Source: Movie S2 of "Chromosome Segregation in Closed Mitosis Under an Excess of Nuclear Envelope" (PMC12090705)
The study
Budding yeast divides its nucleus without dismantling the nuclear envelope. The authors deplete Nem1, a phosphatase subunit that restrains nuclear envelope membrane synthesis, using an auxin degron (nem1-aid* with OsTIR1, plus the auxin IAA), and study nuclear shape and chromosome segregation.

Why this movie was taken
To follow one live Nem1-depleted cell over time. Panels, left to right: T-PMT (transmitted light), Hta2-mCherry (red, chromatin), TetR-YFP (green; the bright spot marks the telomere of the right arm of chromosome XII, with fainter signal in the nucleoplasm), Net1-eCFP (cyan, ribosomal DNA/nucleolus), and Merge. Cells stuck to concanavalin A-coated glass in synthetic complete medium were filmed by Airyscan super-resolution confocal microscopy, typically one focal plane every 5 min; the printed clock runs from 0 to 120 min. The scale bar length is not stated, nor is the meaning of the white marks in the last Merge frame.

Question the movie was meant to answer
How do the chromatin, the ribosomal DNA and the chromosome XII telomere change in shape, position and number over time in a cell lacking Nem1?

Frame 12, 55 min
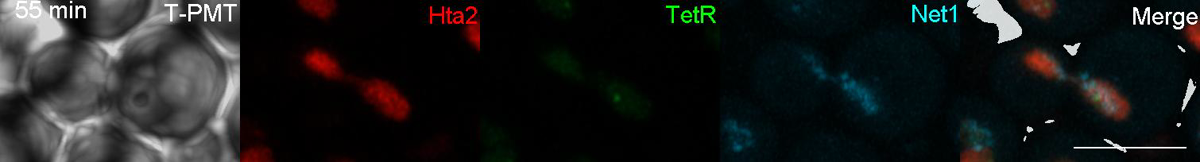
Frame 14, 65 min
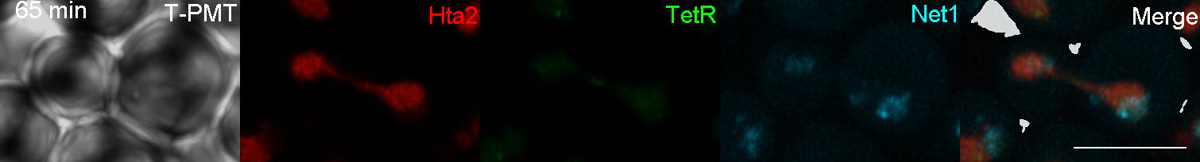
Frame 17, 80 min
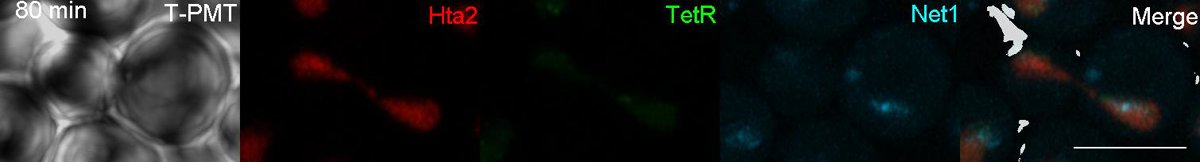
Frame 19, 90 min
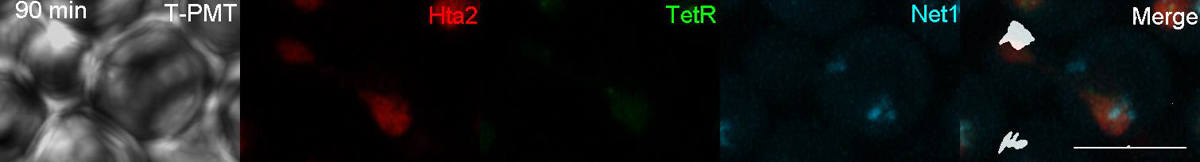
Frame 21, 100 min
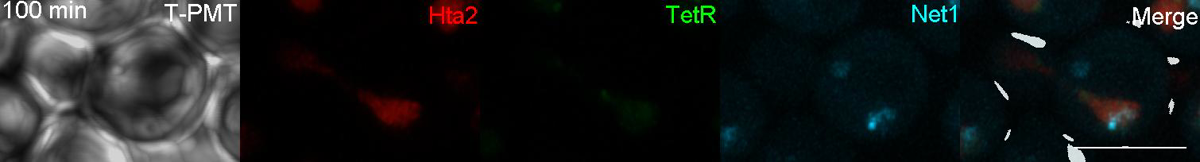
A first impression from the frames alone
Chromosome XII telomere tags reach the bridge near the neck, then fall back into the mother instead of entering the bud. Seen: two separated foci lie in the mother at 60 min. At 65 min an elongated focus lies on the bridge close to the neck. At 70-75 min foci lie on the mother's side of the bridge, and at 80-85 min one focus sits at the tip of the mother's chromatin, clearly farther from the neck. It stays on the mother side to the end. Established: the tag is distal to the rDNA, so one sister should be pulled budward late and should not return. Inference: both distal arms may have been drawn toward the bud, with one or both then sliding back. This could follow from non-disjunction, breakage of a stretched arm, or loss of pulling force while linkage persists. This retreat is more specific than a telomere that simply lags, and the summary does not develop it. One plane cannot exclude that one sister went on into the bud out of focus.

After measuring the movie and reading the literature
Chromosome tips approach neck, then retreat into mother
In one dividing yeast cell lacking Nem1, a tagged tip of chromosome XII reaches the neck between mother and bud and five minutes later is back near the mother's DNA; the authors already describe this cell's tips as moving back and forth.

What could not be tested comes first: no z-stack, no Nem1-positive movie, no count of tags per daughter, and no way to prove which focus is which across five-minute gaps. Everything about the retreat is from one cell.

In yeast anaphase the end of the long right arm of chromosome XII separates last. The two sister ends part near the neck, then each recoils to its own nucleus. The first reader saw the ends reach the neck and fall back into the mother.

The retreat is in the pixels (1 of 1 cell). Measured from the fitted mother edge, foci are 16 and 26 px inside at 60 min; one is at the edge at 65 min (-2) and 70 min (-5, with another at 27); two are 16 and 22 px inside at 75 min; one is 24 px inside at 85 min. Ranges over near-equal fits do not overlap across the 70-75 min step, and distance to the bud edge grows from 6 to 23 to 37 px between 70 and 80 min. The foci are plain by eye.

Several measurements count against a bolder claim. Both foci were already inside the mother at 60 min, so the excursion is brief. The mother's chromatin changes shape at 70 min, so the plane may have shifted. The late focus moves back to 13-17 px by 110-120 min. A faint focus lies just outside the mother edge at 95 min. My whole-field drift tests missed a real cell movement at 85-90 min and are discarded; only distances within the cell are used. 'Instead of entering the bud' is unproven: the second sister is unaccounted for from 85 min, and the remaining focus is no brighter than one 75-min focus. Non-disjunction and breakage have no positive support.

Movie S1 shows one focus recoiling into the mother while a bud-side focus comes and goes: 1 of 2 other movies for recoil, 0 of 2 for both foci on the mother side.

The authors report the movement. The caption of Fig S5, for this movie, says the resolved sisters went back and forth with a bridge until 95 min. Fig 3E shows reversals with auxin and none visible without, the text discusses them, and Fig S6 notes sisters approaching. Same-cell-body telomeres at this locus are known after DNA breaks in telophase arrest; stretching and recoiling is normal. What remains is one frame with both foci on the mother side.

My reading, about 75%: lagging sister arms oscillating on a persistent bridge. The movement is seen; slack envelope, recoil force and a Nem1 cause are untested here.

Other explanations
(1) Regression of a sister from the neck to the mother as a lasting state: about 0.12. For: both foci on the mother side at 75 min, outer one at the neck at 65-70. Against: no focus was firmly inside the bud before; one focus is seen from 85 min with summed excess 1224, like one 75-min focus (1190, 1270), not two; possible neck focus at 95 min. (2) Non-disjunction with both tags kept in the mother: about 0.07. For: no secure bud focus at any time. Against: sisters resolved, single late focus; bud out of focus so not excluded. (3) Breakage of a stretched arm: about 0.02; no direct evidence. (4) Tilt, plane change or swapped spot identity producing most of the apparent retreat: about 0.04. For: abrupt shape change at 70 min, one plane. Against: 65 min also has the neck focus, and mother-based and bud-based distances agree.

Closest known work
Nearest: PMC12090705 itself (opened), same cell and same back-and-forth; left over is only the mother-side position of both foci in one frame. PMC6598993 (opened; Ayra-Plasencia and Machin 2019): about 20% of segregated sister loci end up in the same cell body after double-strand breaks in cdc15 telophase arrest, some coalescing, Rad9-dependent; same chromosome end, different trigger, arrested cells. PMC2938479 (opened; Renshaw 2010): normal stretching and condensin-driven recoiling, on a chromosome without rDNA; no reversal described in the passages read. PMC3280967 (not opened, abstract only): engineered cXIIr non-disjunction and breakage. Ivanova 2020 is cited by the source for reversals in late arrest; not found or opened.

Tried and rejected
Whole-field T-PMT shift, by phase correlation and by NCC, rejected as a drift test: it recovers a synthetic 10 px roll but misses the target cell's real movement at 85-90 min. Free-radius mother fit at 70 min rejected (r = 46) and replaced by ranges over near-equal fits. Bud peaks at 80-85 min rejected as texture: bud peaks of 5-6 SD also occur at 50 and 60 min, which also limits the 95-min focus. Summed brightness as a tag counter is weak: it varies from 599 to 1539 with focus, overlap and bleaching.

